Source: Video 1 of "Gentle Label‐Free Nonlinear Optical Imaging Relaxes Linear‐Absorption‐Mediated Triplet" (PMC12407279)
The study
The authors scan unlabelled cells and tissues with near-infrared femtosecond pulses and ask how this light affects the sample, using the sample's own emission, recorded during imaging, as the readout.

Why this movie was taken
It is a time-lapse of one field of cultured Syrian golden hamster kidney fibroblasts (BHK-21), with no dye or fluorescent protein, scanned again and again by the eSLAM microscope (1110 nm excitation, 5 MHz pulses). The same laser both illuminates and images the cells. Cyan is three-photon-excited autofluorescence (3PAF, detected at 417-477 nm); yellow is two-photon-excited autofluorescence (2PAF, 593-643 nm). The microscope also records second- and third-harmonic signals; whether they are included here is not stated. Single panel. Frame rate 0.56 Hz, about 1.8 s per frame; the printed clock runs from 0.0 to 86.4 s. No scale bar in the frames, and the field size for this movie is not stated.

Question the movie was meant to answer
Does the cells' autofluorescence change during repeated scanning, and if so where, when and in which colour?

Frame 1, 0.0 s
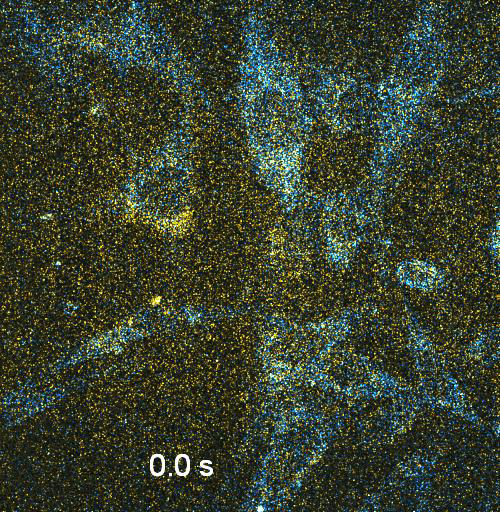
These hamster kidney fibroblasts report their own metabolism through molecules they already contain. In the 3PAF band the main emitter is probably NAD(P)H, the reduced electron carrier of cytosol and mitochondria. The 2PAF band probably collects flavins bound to mitochondrial enzymes, plus lysosomal pigments such as lipofuscin. Respiration continually passes electrons from NADH through flavoproteins to oxygen, so the two signals normally shift with redox state. The experiment asks whether absorbing repeated femtosecond pulses disturbs this: bleaching would dim the emitters, whereas oxidative damage or new photoproducts could brighten them.

At the start the cells are dim, with intact outlines and no sign of acute injury at this resolution. They are spread and elongated, with tapering processes that cross and touch, as expected of adherent fibroblasts. 3PAF fills their cell bodies and processes diffusely, consistent with a cytoplasmic NAD(P)H pool. Darker ovals bordered by signal may be nuclei, which hold little NAD(P)H, or gaps between cells. 2PAF is weak and spread over cells and cell-free areas, apart from a patch beside one cell's dark centre and a few compact spots, perhaps lysosomes or clustered mitochondria. One small point stands out at the tip of the lowest cell, cut by the field edge. It is near saturation in both bands, far above ordinary cytoplasm, and could be an absorbing granule or debris. A small, bright-rimmed oval body could be a rounded cell or a fragment. This is the baseline, although making it has already delivered some light.

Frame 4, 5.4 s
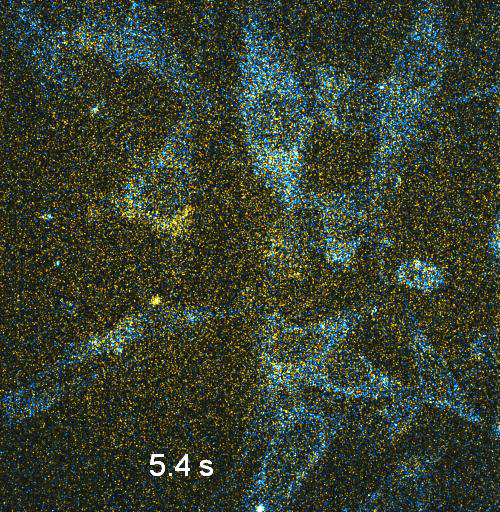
The fibroblasts have so far absorbed the first few scans without a clear response. Their bodies and crossing processes stay in place without rounding, blebbing or retracting, and the diffuse 3PAF in their cytoplasm shows no change beyond noise. The pool that is probably NAD(P)H is therefore neither visibly bleached nor strongly oxidised. The 2PAF patch beside one cell's dark centre, the compact spots and the near-saturated point at the lowest cell's tip also persist. A faint point, bright in both bands, can just be made out on the inner edge of the upper-right cell; it may have been hidden in noise before.

The grain of the weak 2PAF drops after the first frame while mean brightness barely changes, so this is averaging, not bleaching: successive frames share noise as if each blended about five scans, with fewer available at the start. Any response shorter than roughly 9 s would be smeared out, and noise alone can look like a change lasting several frames. Five seconds is also too short to rule out a delayed, cumulative effect.

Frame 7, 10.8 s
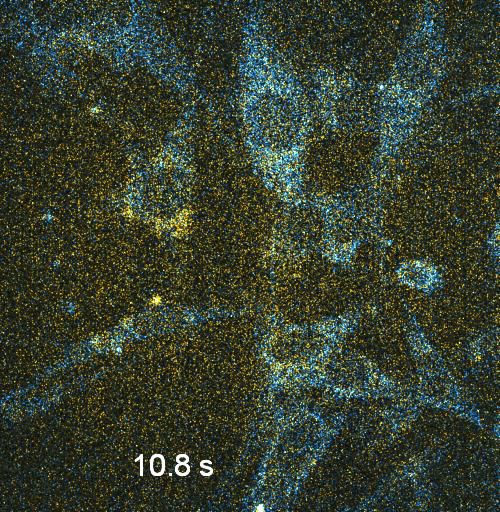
A local response may be starting while the fibroblasts as a whole hold their baseline. The near-saturated point at the lowest cell's tip now covers about a third more area than at 5.4 s, in both bands. One small step does not establish a trend, but new emission from an absorbing site would look like this. The faint point on the upper-right cell persists without clear growth.

Elsewhere, cell bodies and crossing processes keep their positions, and cytoplasmic 3PAF, probably NAD(P)H, shows no sustained rise or fall. Either each dose consumes little of this pool, or dehydrogenases and diffusion replace what is lost; the movie cannot separate these. The 2PAF patch beside one cell's dark centre and the compact spot above the long process persist, so their emitters are not bleaching quickly.

A dark oval in the large upper fibroblast is ringed by 3PAF, which favours a nucleus surrounded by NAD(P)H-rich cytoplasm over a gap between cells. A 2PAF speck near the right-hand processes, weakly detectable from the start, looks brighter now. It might be a lysosome, and it is too weak to call damage unless it grows.

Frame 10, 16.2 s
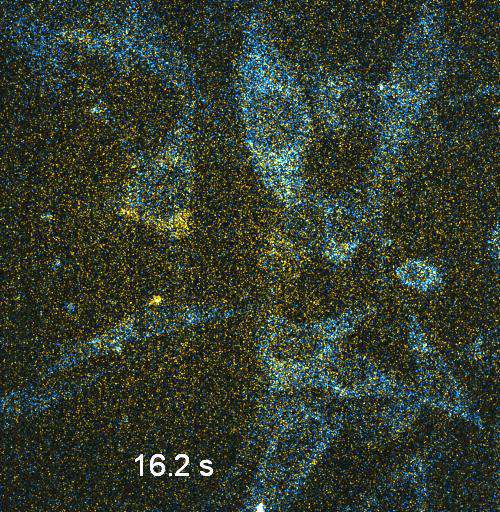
The fibroblasts still show no general damage response after about ten scans. Their bodies and crossing processes stay spread and attached, and cytoplasmic 3PAF neither fades nor rises steadily, so the pool that is probably NAD(P)H is holding up under the accumulating dose.

Two sites bright in both bands deserve watching. The one at the lowest cell's tip stays larger than at the start, and the faint point on the inner edge of the upper-right cell keeps reappearing in the same place, so it is a real structure rather than noise. Neither has grown clearly over these few scans.

2PAF is beginning to slip in cell-free areas as well as beside the cells. A faint emitter in medium or substrate could be bleaching, or detector background could be falling; steady cytoplasmic 3PAF, which depends on the cube of laser intensity, argues against a weaker beam. The 2PAF patch beside one cell's dark centre is unchanged. The speck near the right-hand processes has not grown and is fainter, which weakens the case for a photoproduct there.

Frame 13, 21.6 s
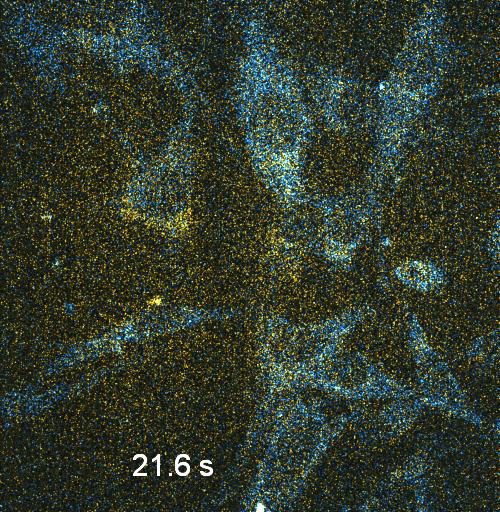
The 2PAF patch beside one cell's dark centre begins to dim, losing about a fifth of its excess over nearby background within these few scans, along both its left arm and its right corner. The same cell's 3PAF changes much less. Bleaching of an orange-emitting pigment, such as lipofuscin or flavin, would do this, although cell-free 2PAF is falling at the same time, so part of the loss may share a cause with the background. Flavin oxidation should have brightened the patch instead.

The site at the lowest cell's tip edges upward again in both bands, while 3PAF at the upper-right cell's point may be starting to rise; that rise is still near the noise. Otherwise the fibroblasts stay spread and attached, and their cytoplasmic 3PAF, probably NAD(P)H, shows no steady change.

The lower end of the upper fibroblast is bright in both bands throughout. Mitochondria clustered beside the nucleus could explain this, since they hold both NADH and flavoproteins, but the noise hides individual organelles. In contrast, the patch and the compact spot above the long process emit mainly 2PAF, which probably means a different pigment mix.

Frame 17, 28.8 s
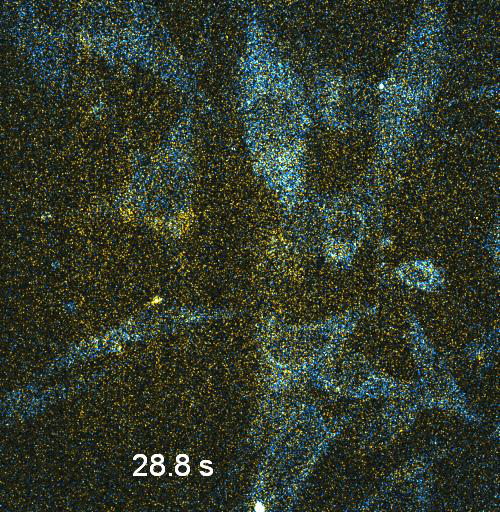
Bright emission is now building at two fixed sites while the surrounding fibroblasts stay calm. The site at the lowest cell's tip has grown by about 40% in area since 21.6 s, and the point on the inner edge of the upper-right cell has become compact and distinct in both bands. Photoproducts forming around an absorbing granule are a good candidate: in brain sections scanned repeatedly with picosecond pulses, fluorescent spots likewise appeared and grew with accumulated dose (PMC4208781). Lateral drift cannot produce this, because neither the sites nor the cells shift sideways; a change in depth is still possible.

The cells remain spread and attached without blebbing or retraction, and cytoplasmic 3PAF, probably NAD(P)H, shows no sustained loss or gain across the field. The 2PAF patch remains about a quarter below its starting strength, whereas the compact spot above the long process still persists near its earlier level. The 2PAF of cell-free areas has slipped further. 3PAF rings a dark centre in the small cell below and to the right of the upper fibroblast, probably cytoplasm around a nucleus.

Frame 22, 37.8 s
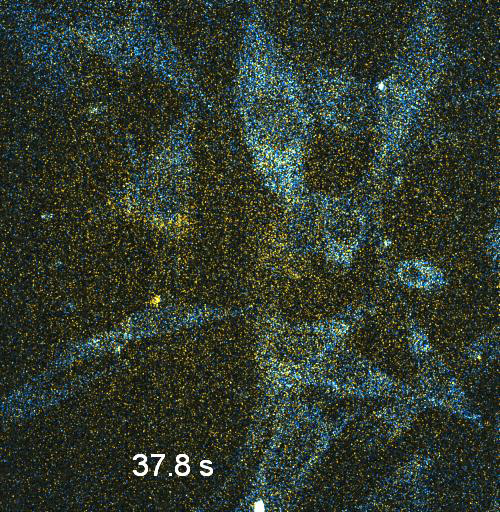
The point on the upper-right cell brightens sharply, in both bands together: its 2PAF contrast rises by about two-thirds within these nine seconds and its core begins to saturate. The site at the lowest cell's tip keeps growing too, by nearly a third in area. Emission rising at fixed points in two widely separated spectral bands does not fit a simple NAD(P)H-flavin redox shift, which should move the bands in opposite directions. Broad-spectrum photoproducts at a strongly absorbing granule fit better, though the chemistry is a guess and a change in focal depth could add to the gain.

The fibroblasts themselves stay spread and attached, and their crossing processes and the paired strands of the long process keep the layout they had at the start. Cytoplasmic 3PAF, probably NAD(P)H, is broadly steady, so damage is not yet general. The 2PAF patch continues to weaken slowly and now has about two-thirds of its starting strength, which fits bleaching. The compact spot above the long process and the speck beside the right-hand processes persist.

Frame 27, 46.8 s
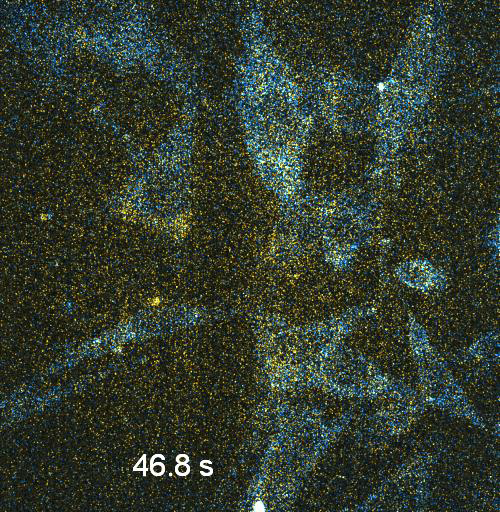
Two bright sites now dominate the response: the point on the upper-right cell is near saturation and its bright core has spread by about 40% since 37.8 s, while the larger site at the lowest cell's tip grows only slightly. Because both saturate, added emission now shows mainly as area.

2PAF also starts to rise in the cytoplasm of the lowest cell, whose tip holds one site, while its 3PAF stays level. Flavin oxidation or spreading photoproducts could do this; the gain is still small.

Other pigments are being lost. The compact spot above the long process drops by about a third in 2PAF within a few scans, and the 2PAF patch stays near two-thirds of its starting strength, its left arm flickering within the noise. Bleaching is a good candidate for both, but the abrupt drop of a small granule could also mean that it moved in depth.

The cells remain attached and spread with no blebbing. 3PAF in the upper end of the large upper fibroblast is nearly a fifth below its starting level above background, a local loss that could be NAD(P)H bleaching or a small focus change.

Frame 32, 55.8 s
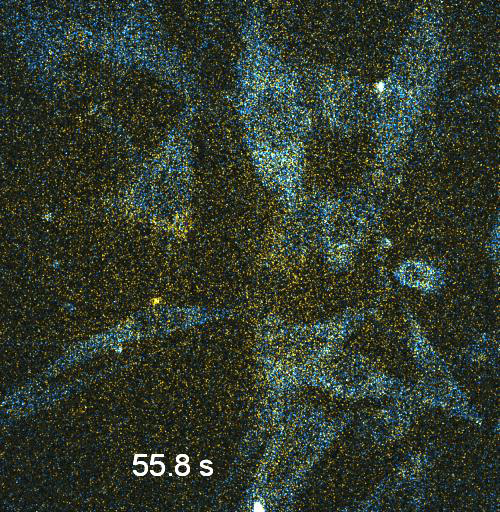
The point on the upper-right cell keeps growing, its bright area rising by a further 60% and its contrast increasing in both bands, so local emission is still building with continued scanning. The site at the lowest cell's tip briefly gives back about a fifth of its area. It lies on the field boundary and is saturated, so a small depth change, partial bleaching or a shift in the granule could all cause this; it remains far larger than at the start.

The cytoplasm of the lowest cell keeps its raised 2PAF while its 3PAF stays level. The rise therefore outlasts the noise, and it does not resemble a general gain in brightness.

The compact 2PAF spot above the long process recovers a little, and the 2PAF patch neither recovers nor fades much. Bleached pigment can regain some fluorescence if molecules redistribute, as seen for a lipofuscin component (PMC4569084), but a granule moving in depth would look the same. The fibroblasts stay spread and attached, and 3PAF across most of the cytoplasm, probably NAD(P)H, neither collapses nor climbs.

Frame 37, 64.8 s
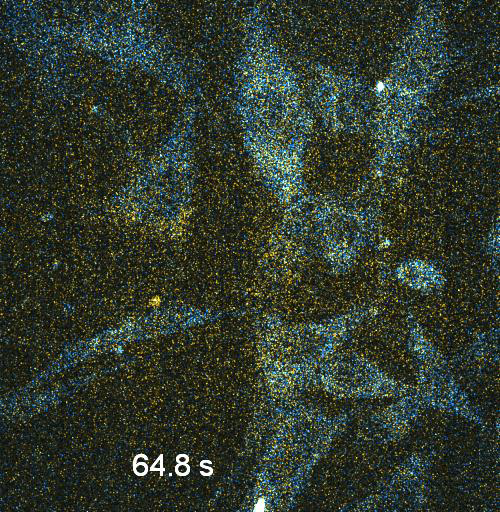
The bright site at the lowest cell's tip resumes growth, enlarging by about 40% since 55.8 s and extending inward from the field edge. The cells do not shift sideways, so the site is not simply being carried into view; new emission at the granule or a depth change remains possible. The point on the upper-right cell holds the size it gained by 55.8 s and stays saturated, so its emission has reached a plateau rather than reversing.

The fibroblasts are otherwise stable: bodies and processes remain spread without blebbing or retraction, and cytoplasmic 3PAF, probably NAD(P)H, shows no sustained loss or rise across most of the field. 2PAF in the lowest cell remains above its earlier low but has stopped climbing.

The compact 2PAF spot above the long process looks a little broader, without losing total signal in these scans or moving away. A pigment granule shifting slightly in depth would do that, although noise of this size persists over several frames. The 2PAF patch stays at about 60% of its starting strength, fitting slow bleaching that has nearly levelled off.

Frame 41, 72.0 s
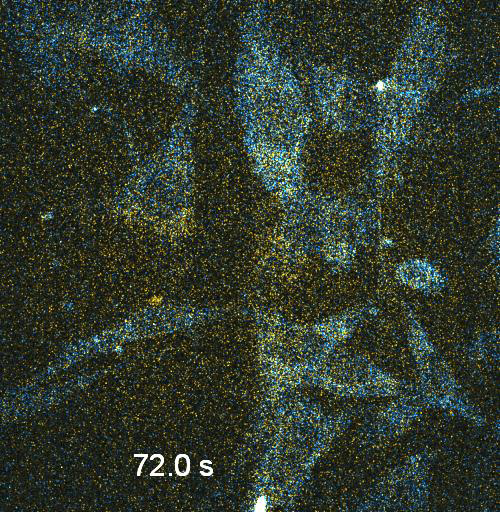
Emission at the lowest cell's tip continues to spread, by about a quarter in area in these seven seconds, while the point on the upper-right cell creeps upward in both bands. The accumulating light therefore still drives, or at least accompanies, a local rise at the same two places.

The cells around them remain spread and attached without blebbing, and cytoplasmic 3PAF shows no sustained loss or gain across most of the field, so the pool that is probably NAD(P)H has not been generally depleted. Dark centres in the oval body, the patch-bearing cell and the small cell below the upper fibroblast vary by no more than the noise, so they give no evidence for NAD(P)H entering or leaving nuclei.

The compact 2PAF spot above the long process looks flatter and weaker, with about 30% less signal than at the start. Bleaching of a pigment granule fits the long decline, while a depth change may explain its brief swings. The 2PAF patch persists without spreading, so photoproduct build-up there remains unsupported.

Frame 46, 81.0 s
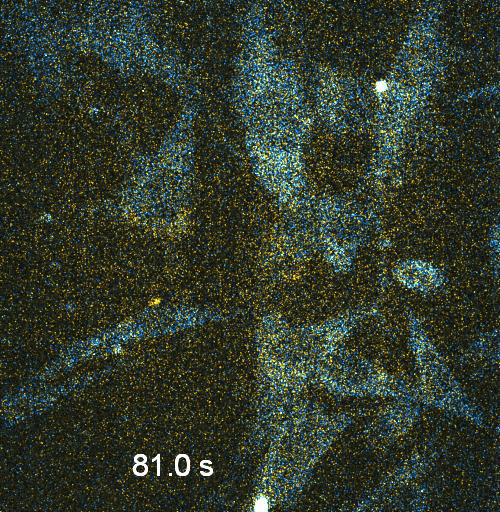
Local emission surges: the bright area on the upper-right cell doubles within these nine seconds, and the site at the lowest cell's tip grows by about a quarter. Both saturate both bands, so part of the spread is glare around a brighter core rather than a larger granule. A self-reinforcing process could explain the acceleration, if photoproducts absorb more of the next pulses, but the movie cannot test this.

The cells holding these sites now change too. 2PAF in the lowest cell's cytoplasm is nearly a fifth higher than at 37.8 s, most strongly near the bright site, and the upper-right cell shows a smaller rise. 3PAF in both stays nearly level and cell-free 2PAF is flat, so neither a brighter beam nor simple glare across the field explains it. Flavin oxidation or dispersed photoproducts could.

The compact 2PAF spot above the long process looks tighter from about 77 s, but its total signal does not recover, so bleaching remains possible. The 2PAF patch weakens further, to about half its starting strength. The fibroblasts remain spread and attached without blebbing.

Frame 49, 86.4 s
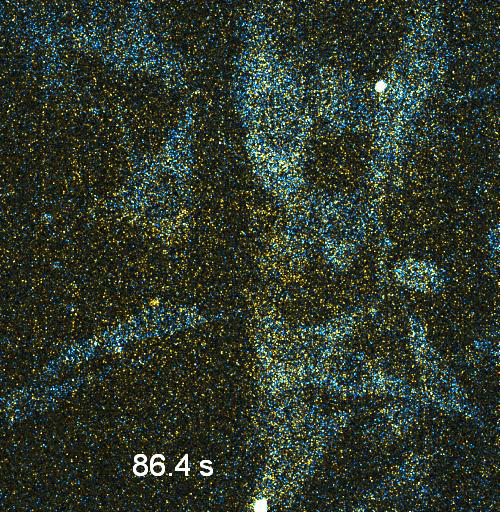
The fibroblasts end the movie spread and attached, without blebbing, but two sites now emit far more strongly than at the start in both bands. The bright areas on the upper-right cell and at the lowest cell's tip shrink slightly over the last scans, yet both remain saturated and larger than at 64.8 s. The dip does not undo the long rise, which probably reports local photodamage.

Most cytoplasmic 3PAF still outlines bodies and processes, so the pool that is probably NAD(P)H has been neither generally depleted nor strongly oxidised. The 2PAF patch is below half its starting strength and the compact spot has also lost much of its signal, fitting pigment bleaching beside a stable 3PAF pool.

From 84.6 s both bands become grainier everywhere, including cell-free areas, because fewer neighbouring scans are left to average; this is not flavin oxidation or photoproduct formation. The cells show no overt injury within 86 s, but the brightened sites, the raised 2PAF in the cells that hold them and the short observation time leave delayed injury open.

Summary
These fibroblasts emit light from their own molecules: probably NAD(P)H in 3PAF, and flavins or lysosomal pigments in 2PAF. The cells stayed spread and attached for all 49 frames, without blebbing, and diffuse 3PAF in most cytoplasm neither collapsed nor surged.

Two fixed sites behaved differently. At the lowest cell's tip, a near-saturated point was present at the start and already larger by 10.8 s. Its bright area reached about eight times the starting value at 81.0 s, despite a dip around 50-58 s. On the upper-right cell, a faint point was visible by 5.4 s, brightened steeply from about 27 s, began to saturate by 37.8 s and doubled in area between 72.0 and 81.0 s. Both probably report local photodamage. Late in the movie, 2PAF also rose in the cells holding these sites while their 3PAF stayed level. Meanwhile the 2PAF patch lost about a third of its excess signal by 37.8 s and more than half by the end, and the compact spot fell in steps from about 41 s. Cell-free 2PAF fell by about a fifth, mostly in the first 40 s. Overt cell injury was not visible.

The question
Yes, autofluorescence changed, mainly at two small sites and in both bands. Growth began within the first 11 s at the lower site and became obvious by 28.8-37.8 s at the upper-right one. 3PAF may have led 2PAF at the upper-right point by a few seconds, but noise and saturation leave this uncertain, and apparent size partly follows brightness. Away from the points, 2PAF rose from about 40 s by nearly a fifth in the lowest cell and less in the upper-right cell, while the patch, the compact spot and cell-free areas lost 2PAF. Diffuse 3PAF changed little, apart from a loss of about a fifth at the upper end of the large upper fibroblast. Each frame blends about five scans, so timing is good to several seconds only, and small reversals between neighbouring frames are mostly noise. There was no lateral drift to explain the growth. The movie alone does not prove that light caused it: it has no unscanned control or dose series, depth could change, and the lower site is cut by the field edge. In the study's kidney-tissue movie, many points also brightened to saturation during scanning, so such growth is not peculiar to these cells.

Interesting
1. Emission grew at fixed points while most cytoplasm stayed nearly steady. An absorbing granule may seed photoproducts and then absorb more light, a self-reinforcing process. In brain sections scanned with picosecond pulses, fluorescent spots also multiplied and grew with dose, and the authors proposed lipid-peroxidation products (PMC4208781). I am confident of the growth, but unsure of the mechanism or whether the sites lie inside cells. Spectra, lifetimes, z-stacks and varied power or pauses in scanning would test it.

2. The lowest cell's 2PAF rose most strongly near its bright site, whereas nearby cell-free areas rose much less. Flavin oxidation or spreading photoproducts could explain this without a 3PAF change; scattered light from the saturated site may add to it. Confidence is moderate for the rise and low for the cause. Lifetime imaging of the cytoplasm, with the bright site left outside the scanned area, would separate these.

3. The 2PAF patch and compact spot weakened while 3PAF around the patch largely persisted. Pigments such as lipofuscin may bleach faster than NAD(P)H is lost or replaced. I am confident that the patch dimmed; the spot fluctuated more, and a depth change could contribute. Lysosomal labelling after imaging, with focus locked, would test this.

